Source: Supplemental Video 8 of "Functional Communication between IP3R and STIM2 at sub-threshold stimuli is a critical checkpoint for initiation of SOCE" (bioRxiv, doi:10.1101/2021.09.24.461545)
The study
The authors film STIM2, a protein of the endoplasmic reticulum (ER) membrane that senses calcium inside the ER, in living human HEK293 cells. They test what influences its distribution near the plasma membrane, including IP3 receptors (IP3R), the channels that release calcium from the ER.

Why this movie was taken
It belongs to a set comparing cells with different IP3R content. These HEK293 cells lack all three IP3R types (IP3R-TKO) but stably express wild-type human IP3R1 again (label "hR1"). They also express YFP-tagged STIM2 from the weak TK promoter (label "TkS2"). Forskolin (FSK, 5 µM), which raises cAMP and activates protein kinase A, is added during the movie. Single greyscale panel; brighter means more YFP-STIM2. TIRF microscopy shows only a thin layer next to the coverslip. One frame every 10 s, 31 frames; printed clock 00:00 to 05:00 (min:s). The caption is inconsistent about the addition: basal is given as frames 1-12, forskolin as frames 7-31. No scale bar in the frames shown.

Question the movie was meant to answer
In cells whose only IP3 receptor is re-expressed IP3R1, how is STIM2 distributed near the plasma membrane before forskolin, and does anything change after it?

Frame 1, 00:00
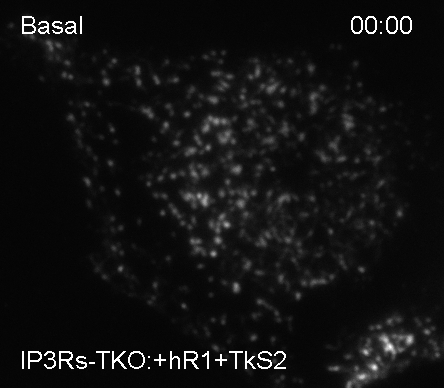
Before any stimulus, much of the STIM2 near the plasma membrane of this HEK293 cell is already gathered into clusters. Separate puncta are scattered across the cell's footprint, with a few short strings and only faint, mesh-like signal between some of them, probably ER tubules carrying unclustered STIM2. From other work, STIM2 spans the ER membrane and holds calcium weakly in its luminal EF-hand, so even a small fall in ER calcium lets some molecules shed calcium, associate and unfold. Their basic tails then bind plasma-membrane phosphoinositides, trapping STIM2 where the ER abuts the plasma membrane, and there it can open Orai channels to refill the store. The puncta are therefore probably ER-plasma membrane junctions holding partly active STIM2, though this frame cannot show whether calcium is entering.

IP3R1 is the only IP3 receptor here and is unlabelled. It could favour clustering by leaking calcium from the ER locally or by helping to organise junctions. Forskolin will raise cAMP; PKA is known to phosphorylate IP3R1 and sensitise it to IP3, so the test is whether more STIM2 is then recruited. STIM2-poor patches may lack junctions or simply lie beyond the TIRF layer. A neighbouring cell has brighter, denser clusters, perhaps from higher expression or closer adhesion.

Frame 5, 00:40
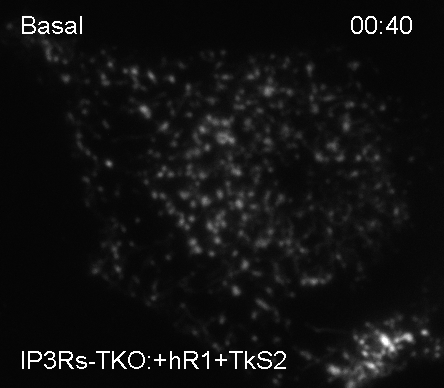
Before forskolin, STIM2 holds a dynamic steady state: the amount near the membrane barely changes while the clusters themselves turn over. Only about half of the brightest puncta still have a counterpart in the same place 40 s later, so many are short-lived or mobile. An arc of puncta near the cell's middle and a short string at its lower margin do stay, as expected if some STIM2 is held at lasting ER-plasma membrane junctions. A bright group left of centre fades by about a third and breaks into separate puncta, whereas a cluster toward the upper left flank brightens by 20 s and remains prominent. Such remodelling probably combines STIM2 exchange with the surrounding ER and movements of ER along, into or out of the TIRF layer.

The main cell shows no general recruitment; its slight dimming could be bleaching or focus drift. In the neighbour, clusters become brighter and more compact by 30-40 s, so STIM2 there, or its ER's closeness to the membrane, can shift without stimulation. Later changes must exceed this spontaneous variation to be credited to forskolin.

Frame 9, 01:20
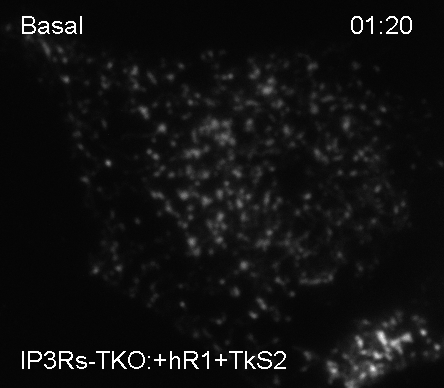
Still labelled Basal at 01:20, this cell keeps STIM2 in a steady state in which a few arrangements outlast the individual puncta. The central arc and the string at the lower margin persist, so the ER probably stays docked at these places while STIM2 exchanges through it; elsewhere about half of the bright puncta have again changed place or faded within 40 s. The cluster on the upper left flank has lost about a quarter of its signal, whereas a short row of puncta just below the arc brightens at 00:50 and keeps part of that gain. Gains and losses side by side, with slow overall dimming, argue against a cell-wide fall in ER calcium, which should recruit STIM2 broadly; local exchange or small ER movements fit better. The softening of all puncta at 01:00 is a brief focus loss, not dispersal, since sharper puncta return by 01:10.

In the neighbour, STIM2 redistributes from one dominant cluster into several elongated, partly branched ones, perhaps following ER tubules or small sheets along the membrane. That too happens without forskolin, if the printed label is right.

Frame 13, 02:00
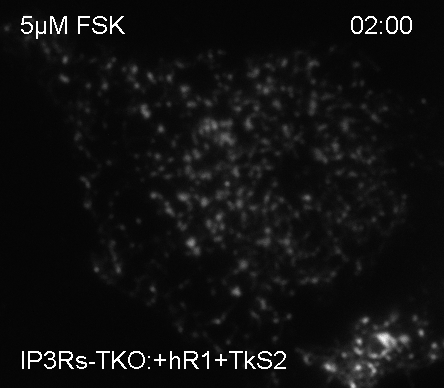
The main cell still keeps STIM2 clustered as it was at rest, and forskolin has had too little time to be judged. The printed label changes only at 02:00, matching the caption's basal range of frames 1-12, so nearly all of this interval is probably unstimulated. In most cells cAMP takes seconds to tens of seconds to rise, and PKA phosphorylation of IP3R1 would follow.

The central arc persists, so its junctions probably remain docked. The string at the lower margin thins into dimmer beads, beginning before the label changes, and a small cluster on the left flank is lost. STIM2 there has probably dispersed back into the ER, or the ER has withdrawn slightly. General dimming is slight and may include bleaching.

In the neighbour, STIM2's branched clusters give way by 01:40 to one large curved cluster that lasts to 02:00. ER remodelling or cluster merging could explain this, but its timing argues against forskolin.

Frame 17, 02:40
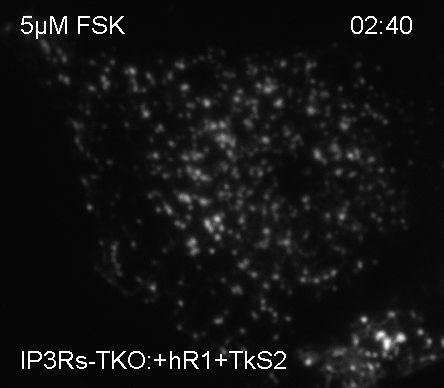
STIM2 now accumulates near the membrane across the main cell, the first cell-wide change in this movie. Little differs until 02:20; at 02:30 the light from the whole footprint jumps by nearly a fifth, many puncta become brighter and more compact, and the gain is kept at 02:40. The string at the lower margin refills as separate beads along the same line, so its junctions probably stayed docked while their STIM2 content fell and rose. More than half of the bright puncta at 02:40 lie where a punctum already stood at 02:20, suggesting that existing junctions trap more STIM2. Because the total rises, some STIM2 must have entered the TIRF layer from deeper ER, or the ER itself has moved closer.

The 30-40 s delay after the label change suits cAMP rising and PKA acting. In other work PKA phosphorylation of IP3R1 potentiates IP3-evoked calcium release (PMC5471599), so the receptor may be draining ER calcium locally; PKA could also act on STIM2 or the junctions. In the neighbour, the large cluster resolves into compact spots at the same time but holds no more STIM2 overall at 02:40 than at 02:20. Refocusing alone would sharpen puncta without adding light, though drift of the cell toward the coverslip could do both.

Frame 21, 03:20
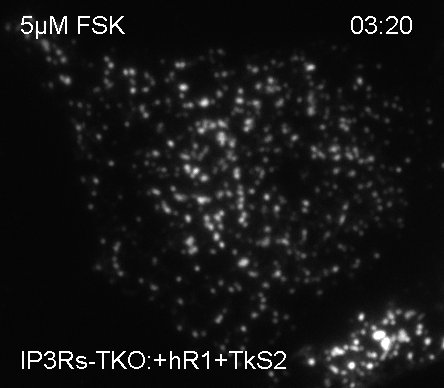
STIM2 keeps accumulating in compact puncta across both cells, so the change seen at 02:30 has now lasted about 50 s and still grows. In the main cell, light from the footprint rises by a further fifth from 02:40 and clearly resolved puncta increase from about 170 to 240. Faint ER-like threads give way to beads, but the diffuse signal between puncta does not fall. STIM2 is therefore probably arriving from deeper ER as well as condensing locally, unless the ER is moving closer to the membrane. By 03:10 a row of beads has formed down the cell's middle, perhaps as STIM2 fills junctions along one ER tubule. Many puncta occupy new or shifted positions. Recruitment is uneven: the lower-margin string dims by 03:00 and stays as weak beads.

The neighbour now joins in. From 02:50 its hazy STIM2 resolves into many bright spots, and its total signal climbs by about 60% from 02:40 to 03:20, bringing its rise since 02:00 level with the main cell's.

PKA-sensitised IP3R1 responding to resting IP3 could be lowering ER calcium near junctions, but no calcium signal is recorded here. Slow drift could still contribute, although the lower string's dimming amid the gains argues against it alone.

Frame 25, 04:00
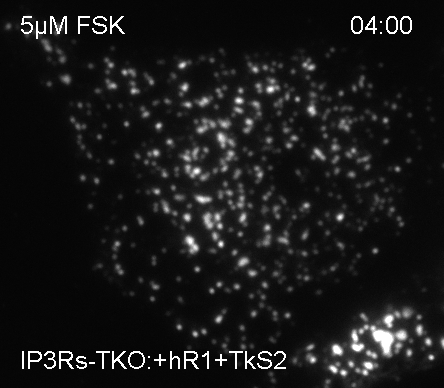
STIM2 recruitment in the main cell has not levelled off two minutes after the label change. From 03:20 to 04:00 the footprint's light rises by another fifth and clearly resolved puncta go from about 240 to 290. They also stay put better: about two-thirds of the bright puncta keep their place over these 40 s, against about half at rest. That fits STIM2 being tethered more firmly to the plasma membrane, perhaps because more of it is in the active, lipid-binding state. The central arc strengthens, while the row of beads down the middle loses its regular line without losing much STIM2. On the lower right, a punctum briefly drawn out into a streak at 03:20 rounds up and nearly doubles in peak brightness by 03:40, probably STIM2 concentrating at one junction. The softening at 03:50 is focus loss, since sharp puncta return at 04:00.

The neighbour also keeps gaining. Its two largest clusters touch at 03:30 and have fused into one by 04:00, and several spots around them enlarge. STIM2-filled junctions there may be expanding or coalescing as ER sheets spread along the membrane, though display saturation could exaggerate the merging. This cell also remodelled before forskolin, so the drug's share remains uncertain.

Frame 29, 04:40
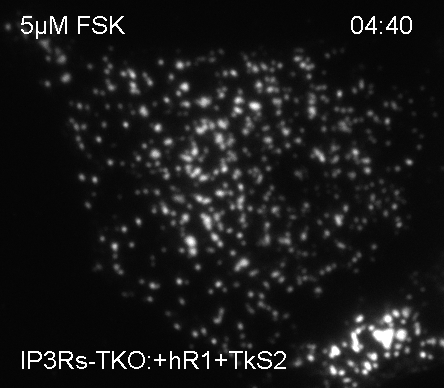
STIM2 in the main cell is still accumulating more than two and a half minutes after the label change, but more slowly. The footprint's light gains about a tenth from 04:00, almost all of it by 04:30, and then holds to 04:40. This slowing could mean that junctions are filling, that the STIM2 free to move is running out, or that ER calcium is settling at a lower level; calcium is not measured. Within the rise, junctions still trade protein. Just above the central arc one dim spot brightens by 04:20 and stays bright, while a prominent cluster a little farther up and to the right breaks into weaker spots over the same time. The arc itself brightens to 04:30. About 70% of the bright puncta keep their places from 04:00, so most STIM2 is probably held at docked junctions, though small ER movements could look like the exchange.

The softening at 04:10 is focus loss, and the compact pattern is back by 04:20.

In the neighbour, the core of the largest cluster stops enlarging and holds its place, while nearby spots link into a short curved string by 04:40, perhaps along one ER tubule. Its coalescence has therefore slowed rather than continuing steadily.

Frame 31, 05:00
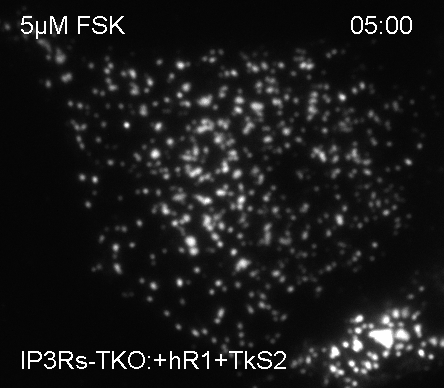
STIM2 in the main cell ends the movie near a plateau, three minutes after the label change: its signal has risen only a few per cent since 04:30. About four-fifths of the clear puncta keep their positions from 04:40 through a slight focus loss at 04:50, and the central arc remains despite some dimming. Lasting junctions with exchanging STIM2 still fit best.

In the neighbour, the short curved string contracts by 04:50 into one compact cluster at its lower end, which persists to 05:00, while the largest cluster holds its place and the cell's total signal still creeps up. STIM2 probably moved along connected ER and concentrated there, or the ER itself retracted, so the string was a brief arrangement.

Overall, STIM2 was already clustered before forskolin and afterwards gathered strongly: the main cell's signal near the membrane at 05:00 is about twice that at 02:00, and clear puncta are about three times as many. cAMP acting through IP3R1 could explain this, but ER moving closer to the membrane and the neighbour's spontaneous remodelling leave it uncertain. Testing that requires cells lacking IP3R and unstimulated controls.

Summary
STIM2 senses calcium inside the ER. From other work, its low calcium affinity and strong binding to plasma-membrane lipids let some of it cluster at ER-plasma membrane junctions even at rest, where it can open Orai channels (PMC9405863). At 00:00 STIM2 is already in many puncta with faint mesh between some of them. To 02:00 there is no recruitment: the signal slowly dims by about 16%, and about half of the bright puncta change place or fade within 40 s. At 02:30, thirty seconds after the label changes to forskolin, light from the main cell's footprint jumps by nearly a fifth. It rises until about 04:30 and then nearly levels, ending about 2.2 times its 02:00 value with about three times as many clear puncta. The thread-like signal becomes beads, but the diffuse signal between puncta does not fall, so STIM2 probably arrives from deeper ER as well as condensing locally. In the neighbour, spots grow and the largest clusters fuse. Probably cAMP, through PKA and IP3R1, promotes STIM2 trapping at junctions; PKA is known to potentiate IP3R1 (PMC5471599), but neither calcium nor PKA activity is measured.

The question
The movie answers it in part. Before forskolin, STIM2 is already clustered near the plasma membrane, in numerous but mostly dim and changeable puncta. After it, STIM2 is in brighter, more numerous and steadier puncta, from 02:30 to the end. Bleaching would dim the cell, and brief defocus spreads light without adding it, so neither explains the gain; ER or the cell moving closer to the coverslip could contribute. The companion movies support a role for the receptor. An ordinary HEK293 cell given forskolin also dims, then rises from 02:30 to more than twice its minimum. An IP3R-TKO cell without IP3R1 shows no rise at that time, only a late, small one after about 04:10 that brings it back to its starting level. An unstimulated control, filmed for only 100 s, shows no rise. These are one cell each, so matched vehicle controls and counts over many cells are still needed. The caption leaves the addition time uncertain; the times here follow the printed label.

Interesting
1. Puncta become steadier as they brighten. About half of the brightest hold their place for 40 s at rest, and about 70% from 03:10 on. Active STIM2 bound to plasma-membrane lipids should move less. The change does not come simply from brighter spots being easier to find again, but calmer ER motion could also produce it. Test by tracking single puncta with an ER marker, and with a STIM2 lacking its lipid-binding tail.

2. The neighbour, which starts brighter, ends with one large fused cluster, yet its total signal rises by about the same factor as the main cell's. Higher STIM2 may favour coalescence rather than a larger response. Confidence is low: it is one cell, cut off by the edge, and its display saturates, so its rise is a lower limit. Test by relating STIM2 level to cluster growth in many cells, and check contact shape by electron microscopy.

3. Recruitment is uneven. STIM2 along the lower margin changes from a continuous string (01:20) to beads (02:40) that persist to 05:00 without sharing the cell's twofold gain, and an area right of the cell's centre stays STIM2-poor apart from a weak punctum from 04:00. Junctions there may be few, or the ER partly beyond the TIRF layer. The pattern is clear, the cause a guess. Test with a luminal ER marker and a junction marker such as MAPPER.

